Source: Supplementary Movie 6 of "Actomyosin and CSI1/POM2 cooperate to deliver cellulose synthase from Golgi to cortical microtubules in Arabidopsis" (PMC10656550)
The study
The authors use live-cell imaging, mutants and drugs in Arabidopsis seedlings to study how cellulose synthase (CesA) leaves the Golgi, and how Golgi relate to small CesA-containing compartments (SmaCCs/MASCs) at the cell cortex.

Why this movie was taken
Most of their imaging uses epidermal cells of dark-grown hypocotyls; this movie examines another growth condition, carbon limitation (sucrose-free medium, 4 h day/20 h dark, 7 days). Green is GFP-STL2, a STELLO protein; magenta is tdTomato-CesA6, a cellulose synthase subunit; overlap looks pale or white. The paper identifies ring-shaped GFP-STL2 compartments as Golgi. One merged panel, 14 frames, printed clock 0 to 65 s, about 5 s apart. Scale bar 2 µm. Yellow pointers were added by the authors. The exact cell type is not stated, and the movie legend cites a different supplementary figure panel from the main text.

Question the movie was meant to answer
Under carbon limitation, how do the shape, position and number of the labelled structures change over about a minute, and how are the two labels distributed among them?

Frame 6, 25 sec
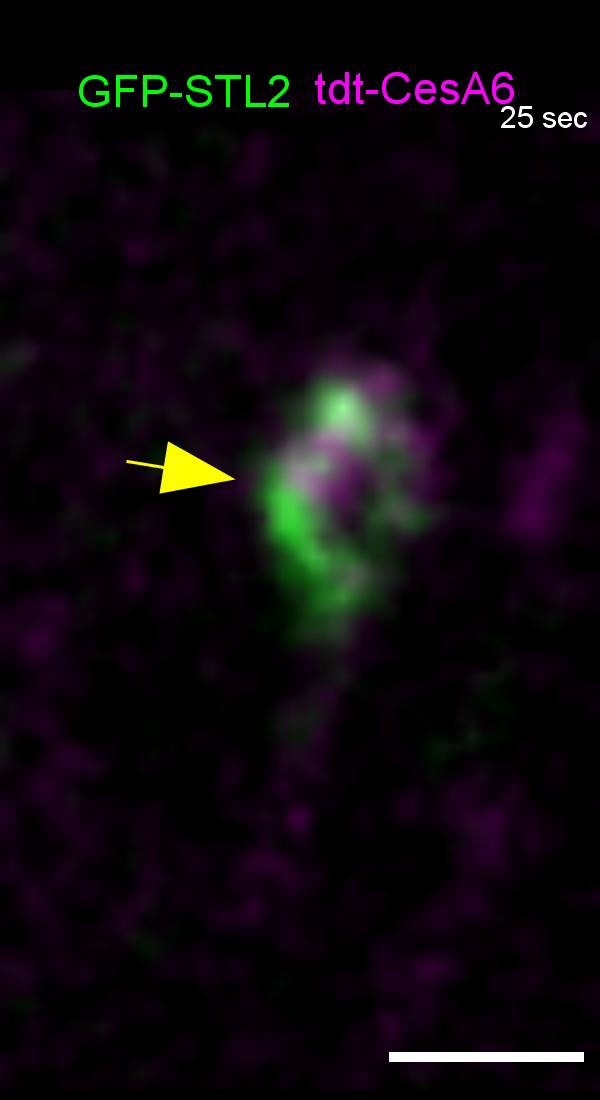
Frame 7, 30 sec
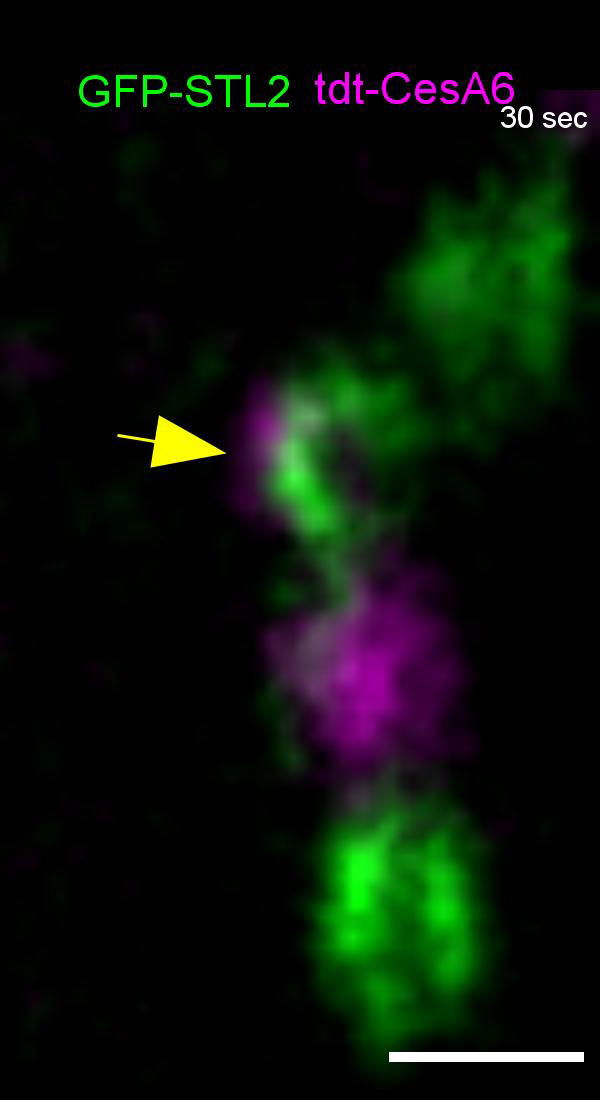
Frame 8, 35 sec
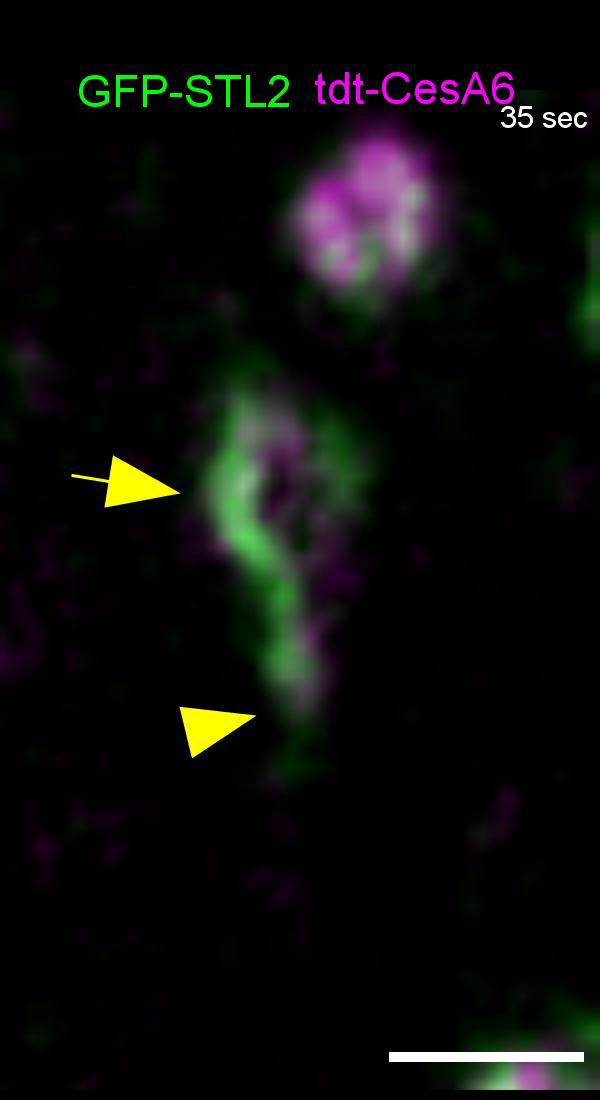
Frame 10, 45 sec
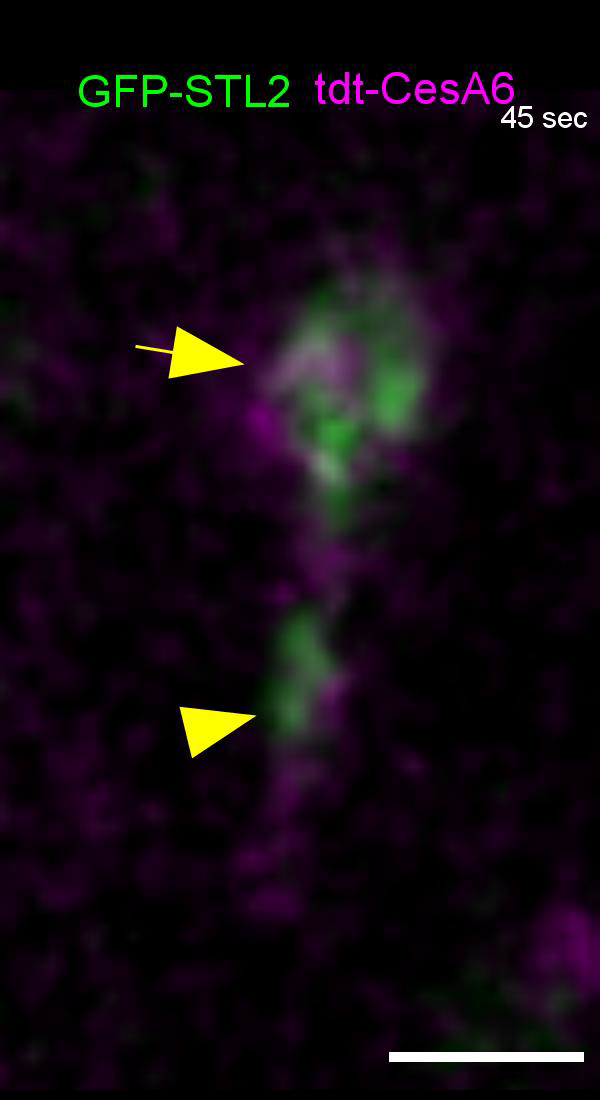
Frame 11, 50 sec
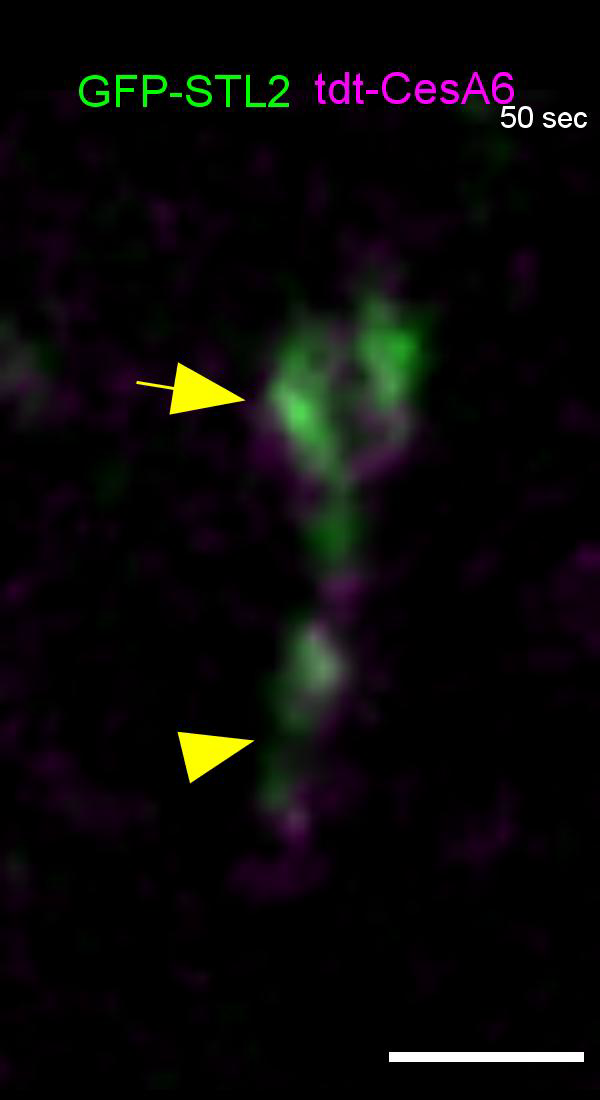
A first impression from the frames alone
The tail's outer end stays fixed at the Golgi's former resting site while the stack leaves. Frames: the ring moves several micrometres in total, yet the tail's outer part and then the fragment stay near the edge of the old footprint, and the far end shifts by only about 0.1 µm between 60 and 65 s. Inference: a link to the cortex or cytoskeleton was made during or before the 15 s pause, and the stack's own travel then pulled the tail. The pause may therefore be a docking step that decides whether and where a fragment is made. The anchor is not labelled here.

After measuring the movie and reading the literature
Golgi tail end stays where the Golgi sat
In this one event the far end of a Golgi membrane tail stays within about half a micrometre, in the area where the Golgi had rested, while the Golgi moves about five micrometres away; the source paper already explains this as anchoring to cortical microtubules, and other movies show that tail ends often slide first and that no rest is needed.

The anchor is not labelled in this movie, and no file allows a test of pause length against tail formation. Those two tests, which the interpretation needs, are missing.

What is seen, in one event: a Golgi body rests, leaves, and a tail and then a fragment stay behind. The ring moved about 0.2 µm net in 15 s, then about 4.2 µm by 50 s and over 5 µm by 55 s. From 35 to 65 s the far GFP-STL2 end stayed within 0.53 µm, inside the old footprint, and shifted 0.09 µm between 60 and 65 s. Against a strict reading, it crept 0.45 µm away from the stack (1.0 µm by a fixed threshold), the tail/fragment centroid shifted 0.8 µm, and the authors' arrowhead 0.62 µm. At 25 s no continuous STL2 tail reaches the old site and the faint CesA6 strand is within control values; it is clear at 40-50 s. The reader's interval should start at 35 s.

One end holding while the other travels cannot be stage drift. Anchoring plus pulling fits, and it is the paper's own 'anchor-pulling model' (Fig. 6). The paper shows tail ends on microtubules, CSI1 at 47 of 60 ends, and retraction in 35 of 35 csi1-3 events. This same event is Suppl. Fig. 4g,h, with a flat fragment branch in the kymograph. In Movie 11 one tail end stays on a CSI1 spot that was beside the Golgi before the tail grew. That the same link acts in this carbon-limited cell is inference.

The title does not generalise. Of four other fragment-forming events measured, three leave the fragment within 1.2 µm of the pre-tail Golgi centre, but only one has an end fixed from the start; in Movies 2, 5 and 7 the arrowhead moves 1.0, 1.1 and 2.3 µm first, and Movie 7's fragment lies 3.14 µm from the starting Golgi. The paper describes such sliding.

The pause as a docking decision is not supported. A clear rest precedes the tail in 1 of 5 other movies; Movie 7 forms a fragment at 2.4 and 2.8 µm per 5 s step, and Movie 8 starts slowly yet retracts. Golgi pauses near MASCs were reported in 2009, as the review file quotes. The open remainder is small: pause length against outcome, which nobody measured in what I read. The finding is ordinary and already explained.

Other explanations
1. Unanchored viscous lag (about 5%). Against: the end creeps away from the stack rather than following it over 30 s; tails without CSI1 retract in the paper (13 of 13, 35 of 35). For: no anchor label here. 
2. Sliding anchor: the end slides along a microtubule and then stops (about 25% as a contribution, a variant of the main model). For: arrowhead shift 0.62 µm here and 1.0-2.3 µm in 3 of 4 other fragment-forming events; the paper reports sliding. Against here: no large slide after 35 s. 
3. A pre-existing CesA6 compartment under the resting Golgi, to which it stayed connected (about 12%). For: faint CesA6-only strand at the lower rim at 40-50 s; Golgi pauses near MASCs reported in 2009. Against: nothing separate is resolvable at 0-15 s. 
4. Artefact (about 3%): thresholds, sequential colours and overlapping Golgi affect 25-30 s and exact ends. Stage drift cannot hold one end while moving the other.

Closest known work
PMC10656550 (source, opened), the nearest: same event, same anchor-and-pull explanation with microtubule, actin and CSI1 labels and mutants. Left over: only the untested idea that rest length decides tail formation and site. 
PMC3952479 (review, opened at passages): SmaCCs/MASCs pause at cortical microtubules, CSI1 labels them; no Golgi tails in the passages read. 
PMC4906169 (STELLO 2016, search abstract only, not opened): STL proteins in Golgi and CesA trafficking. 
Crowell et al. 2009 and Gutierrez et al. 2009: known only as quoted in the source and its review file; Golgi pauses near MASCs. Not opened.

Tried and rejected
Fixed thresholds suggested a larger end shift (rows 717 to 816, 1.0 µm); per-frame relative thresholds give 0.45 µm. The size depends on threshold. 
CesA6 strand at 25 s as proof that the hold existed as the stack left: not above controls; the same test detects it at 40 and 50 s. 
Rest always precedes tail: rejected. 
Ends always fixed at the former site: rejected, 3 of 4 other fragment-forming events slide at least 1.0 µm by the authors' arrowheads (arrowheads are hand-placed). 
Ring tracking failed at 55-65 s and was ambiguous at 30 and 40 s; not used. Automatic tracking in Movie 5 jitters by 0.4 µm, so its rest relies on the stationary pointers. The a check fragment tracker failed on Movie 8, where the tail retracts and no fragment exists, so that value is not used. 
Searches for Golgi pauses linked to tails found no other such paper.

